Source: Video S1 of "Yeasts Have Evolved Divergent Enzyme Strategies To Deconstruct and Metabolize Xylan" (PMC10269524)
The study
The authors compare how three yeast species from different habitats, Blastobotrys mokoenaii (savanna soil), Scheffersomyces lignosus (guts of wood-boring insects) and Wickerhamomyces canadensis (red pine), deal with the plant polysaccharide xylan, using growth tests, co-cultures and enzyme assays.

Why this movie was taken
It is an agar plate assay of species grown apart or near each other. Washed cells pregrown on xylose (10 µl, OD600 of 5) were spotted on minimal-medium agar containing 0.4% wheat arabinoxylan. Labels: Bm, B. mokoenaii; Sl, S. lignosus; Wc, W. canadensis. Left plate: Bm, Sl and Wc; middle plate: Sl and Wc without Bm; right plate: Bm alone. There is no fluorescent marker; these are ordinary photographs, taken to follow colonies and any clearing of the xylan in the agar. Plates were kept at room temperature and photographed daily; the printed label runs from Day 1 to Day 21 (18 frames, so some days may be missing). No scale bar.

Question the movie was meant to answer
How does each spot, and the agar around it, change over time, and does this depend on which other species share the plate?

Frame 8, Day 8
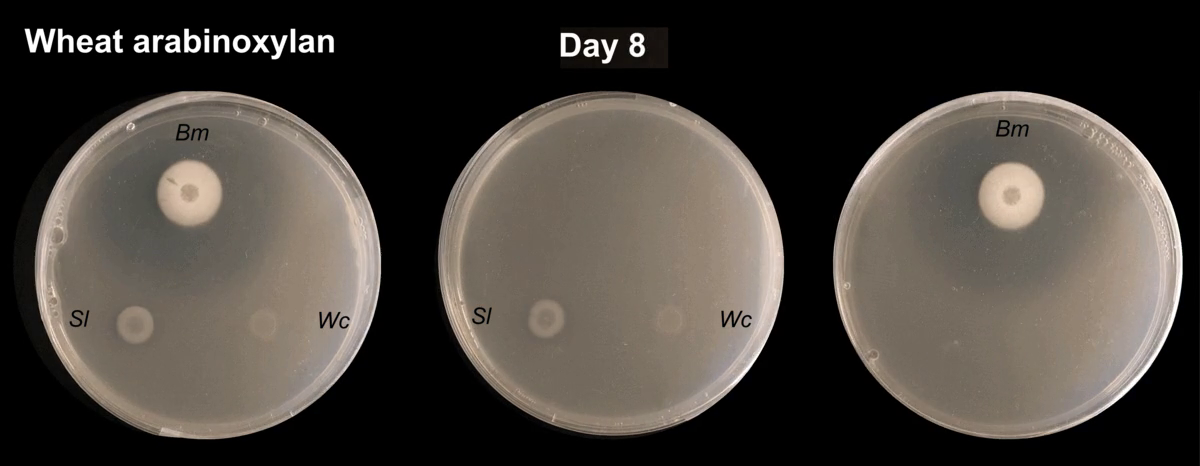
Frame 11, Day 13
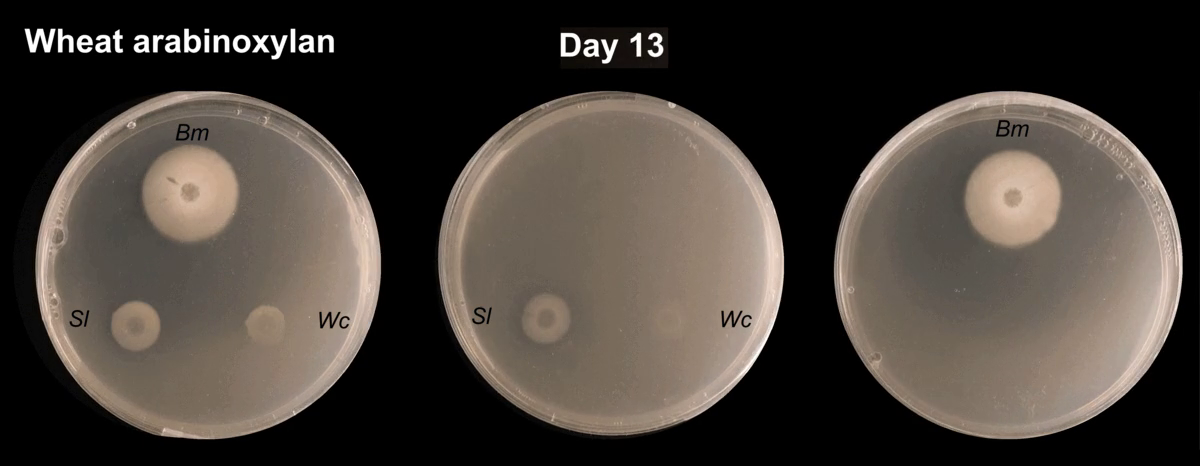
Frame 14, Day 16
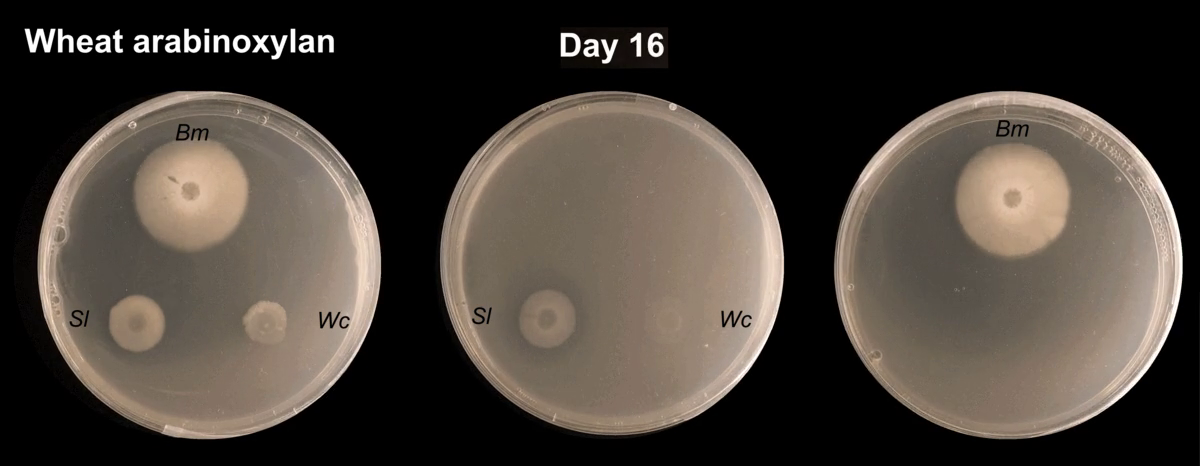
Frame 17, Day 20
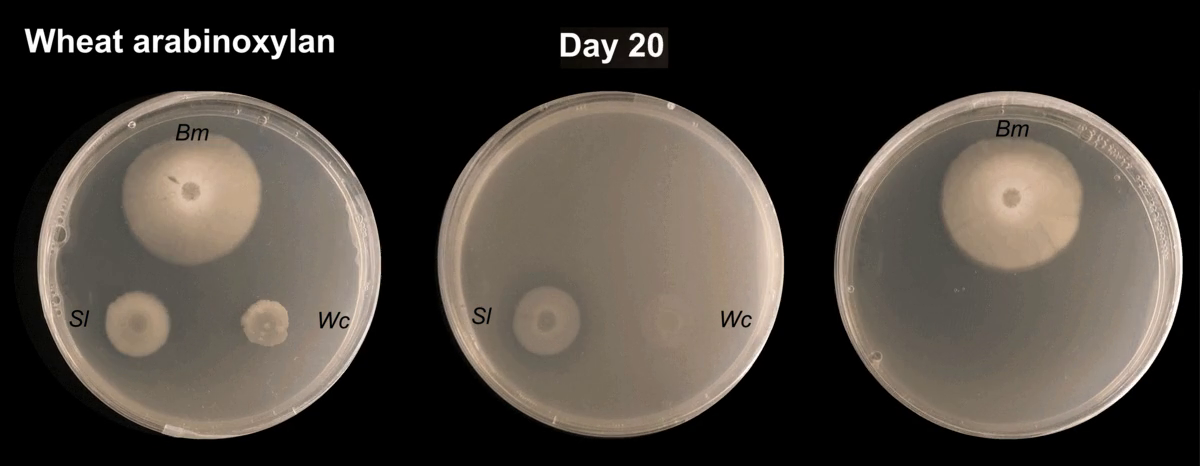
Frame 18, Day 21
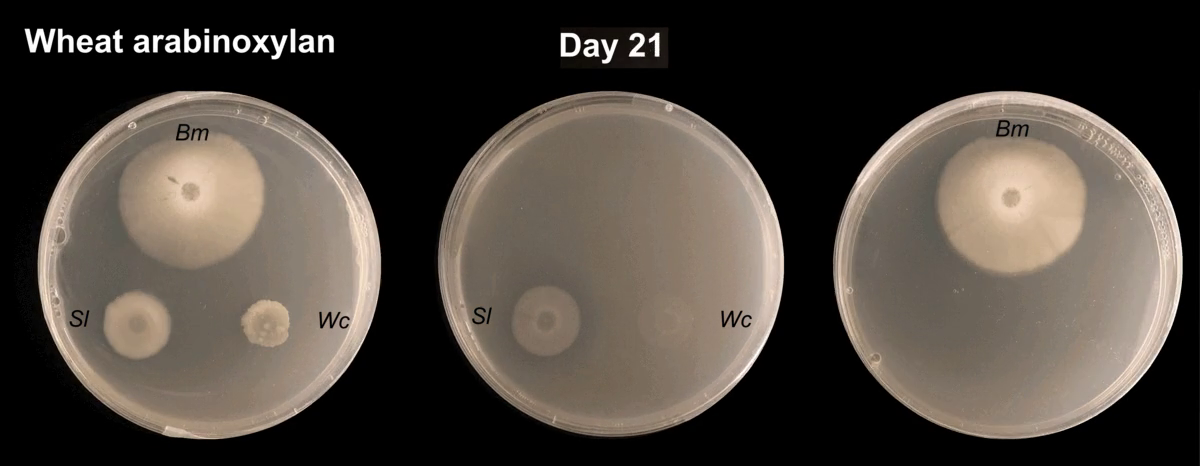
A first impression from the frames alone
Spread and density are uncoupled: B. mokoenaii makes its neighbours denser but no wider. Seen: S. lignosus reaches about the same width on both plates but is much denser beside B. mokoenaii. W. canadensis without B. mokoenaii ends as a nearly transparent film as wide as, or slightly wider than, the dense lobed colony beside B. mokoenaii. If growth were only limited by sugar, the better-fed colony should also spread farther. Inference: spread may be set by a food-independent process (surface spreading, or searching growth under starvation), while released sugar goes into piling up cells. Plain cross-feeding does not by itself predict this.

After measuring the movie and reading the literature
Fed yeast colonies get thicker, not wider
On agar whose only added food is the plant fibre xylan, two yeasts spread as far or slightly farther without a strong xylan-degrading neighbour, but look much fainter in three of four plate comparisons, so the neighbour seems to make them denser rather than wider.

There is one plate per condition, no carbon-free plate and no W. canadensis-only plate, so the cause cannot be tested here. What can be tested is whether width and density are uncoupled, and they are.

With each edge taken at half its own rim height, the colony without B. mokoenaii is narrower at day 21 in 0 of 4 plate pairs (two species, two xylans). S. lignosus is equal: 68 vs 66 px on wheat and 64 vs 63 on beechwood. W. canadensis is 56 vs 48 px on wheat and 52 vs 46 on beechwood, and it spreads about 1.5-1.6 times faster without B. mokoenaii. 'Slightly wider' depends on the method: a fixed low brightness threshold, which favours bright colonies, makes the film level or narrower on many days. 'Not narrower at the end' is the safe claim.

Density differs strongly in 3 of 4 pairs. Rim brightness with and without B. mokoenaii is 43.5 vs 4.2 and 20.2 vs 4.2 for W. canadensis, and 56 vs 24 for S. lignosus on wheat. On beechwood S. lignosus gains little, 42 vs 35. Cleared, darker agar explains about 10 of the 43.5 levels.

The W. canadensis film is probably living growth. It stays at inoculum size for eight days and then widens; it is lobed, and in Video S2 has satellite spots, one of which joins it. It is nearly as bright as the inoculum over four to five times the area. Its integrated brightness is too noisy to prove cell division.

The reader's inference of food-independent spread goes too far. S. lignosus clears xylan on the same plate and may feed the film, which leans its way in both movies, although the lighting gradient lies on that axis. Weak feeding, not none, is the fair description. Spread that depends little on food while height depends on it is reported for E. coli, and wider growth on poorer medium for B. subtilis. S. cerevisiae on YPD does the opposite.

The source paper pictures these plates in Fig 3F,G but reports only that clearing 'enabled growth'. It states that W. canadensis cannot grow on the beechwood xylan used, from 96-hour liquid cultures. The late, slow film on beechwood qualifies that, unless S. lignosus feeds it.

I therefore call this a new case of a known kind. A change from a searching film to a compact colony is possible but untested. It needs W. canadensis alone on xylan and on carbon-free agar, cell counts per area, and microscopy of the film edge.

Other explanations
1. Film fed by S. lignosus products (about 30% as a contributor; compatible with the main explanation). For: S. lignosus clears a halo; its xylanase releases oligosaccharides that W. canadensis senses; the film looks wider on the S. lignosus side in both movies. Against: lighting is uneven along that same axis, several east sectors locked onto the inner ring, and S. lignosus xylanase is cell-bound.
2. Starvation-induced searching or surface-hugging growth of W. canadensis (about 15%). For: faster spread than the fed colony in 2 of 2 movies. Against: smooth to lobed edge; the paper's W. canadensis cells in xylan are single ovals, not filaments (Fig 2F, liquid). No edge microscopy.
3. B. mokoenaii restrains neighbour spread by competition, inhibition or changed agar (about 10%). For: W. canadensis slower beside it. Against: S. lignosus width is the same within about 1 px on average.
4. Xylan precipitated by debranching, not cells (about 5%). Against: no significant arabinofuranosidase or glucuronidase in W. canadensis; lobes and satellites.
5. Passive wetting (about 5%). Against: no widening for 8 days, then steady widening without thinning of the disc.
6. Cleared agar alone gives the contrast: rejected, about 10 of 43 levels.

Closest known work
Nearest: PMC6411370 (opened, passages): E. coli colonies, radial growth not nutrient-limited, height limited. Same uncoupling; a bacterium without neighbours.
PMC7023499 (opened, passages): B. subtilis colony biofilms wider and thinner on reduced LB. Same direction; a bacterium with a matrix mechanism.
PMC4263361 (opened, passages): S. cerevisiae; area rises with glucose, FLO11 keeps cells near the surface and makes larger colonies. Opposite nutrient effect; a possible mechanism.
PMC8254220 (opened, passages): same group; W. canadensis grew well on wheat AX and birchwood GX in liquid, and plates were scored by thickness and size together. Shows use of xylan without Bm; does not separate width from density.
Not opened (search entries only): PMC12271256, PMC11620580, PMC10761962.
Left as new: the same width/density split in xylan-degrading yeasts, set by a cross-feeding neighbour, and a slow W. canadensis film without B. mokoenaii.

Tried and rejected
Main-movie profiles in a check used centres about 20 px too low; discarded, corrected in a check. The sector detector in checks sometimes locks onto the inner inoculum ring, so single-day film widths there are noisy. The fixed-threshold edge reduces or reverses 'slightly wider' on many days; it was kept as contrary evidence, and the half-rim edge was run as the fairer test. The earlier statement 'twice the spread rate' is narrowed to about 1.5-1.6 times. Magnification difference and blank-agar noise checked and rejected. Eight literature searches used; none found this split in cross-fed xylan yeasts.

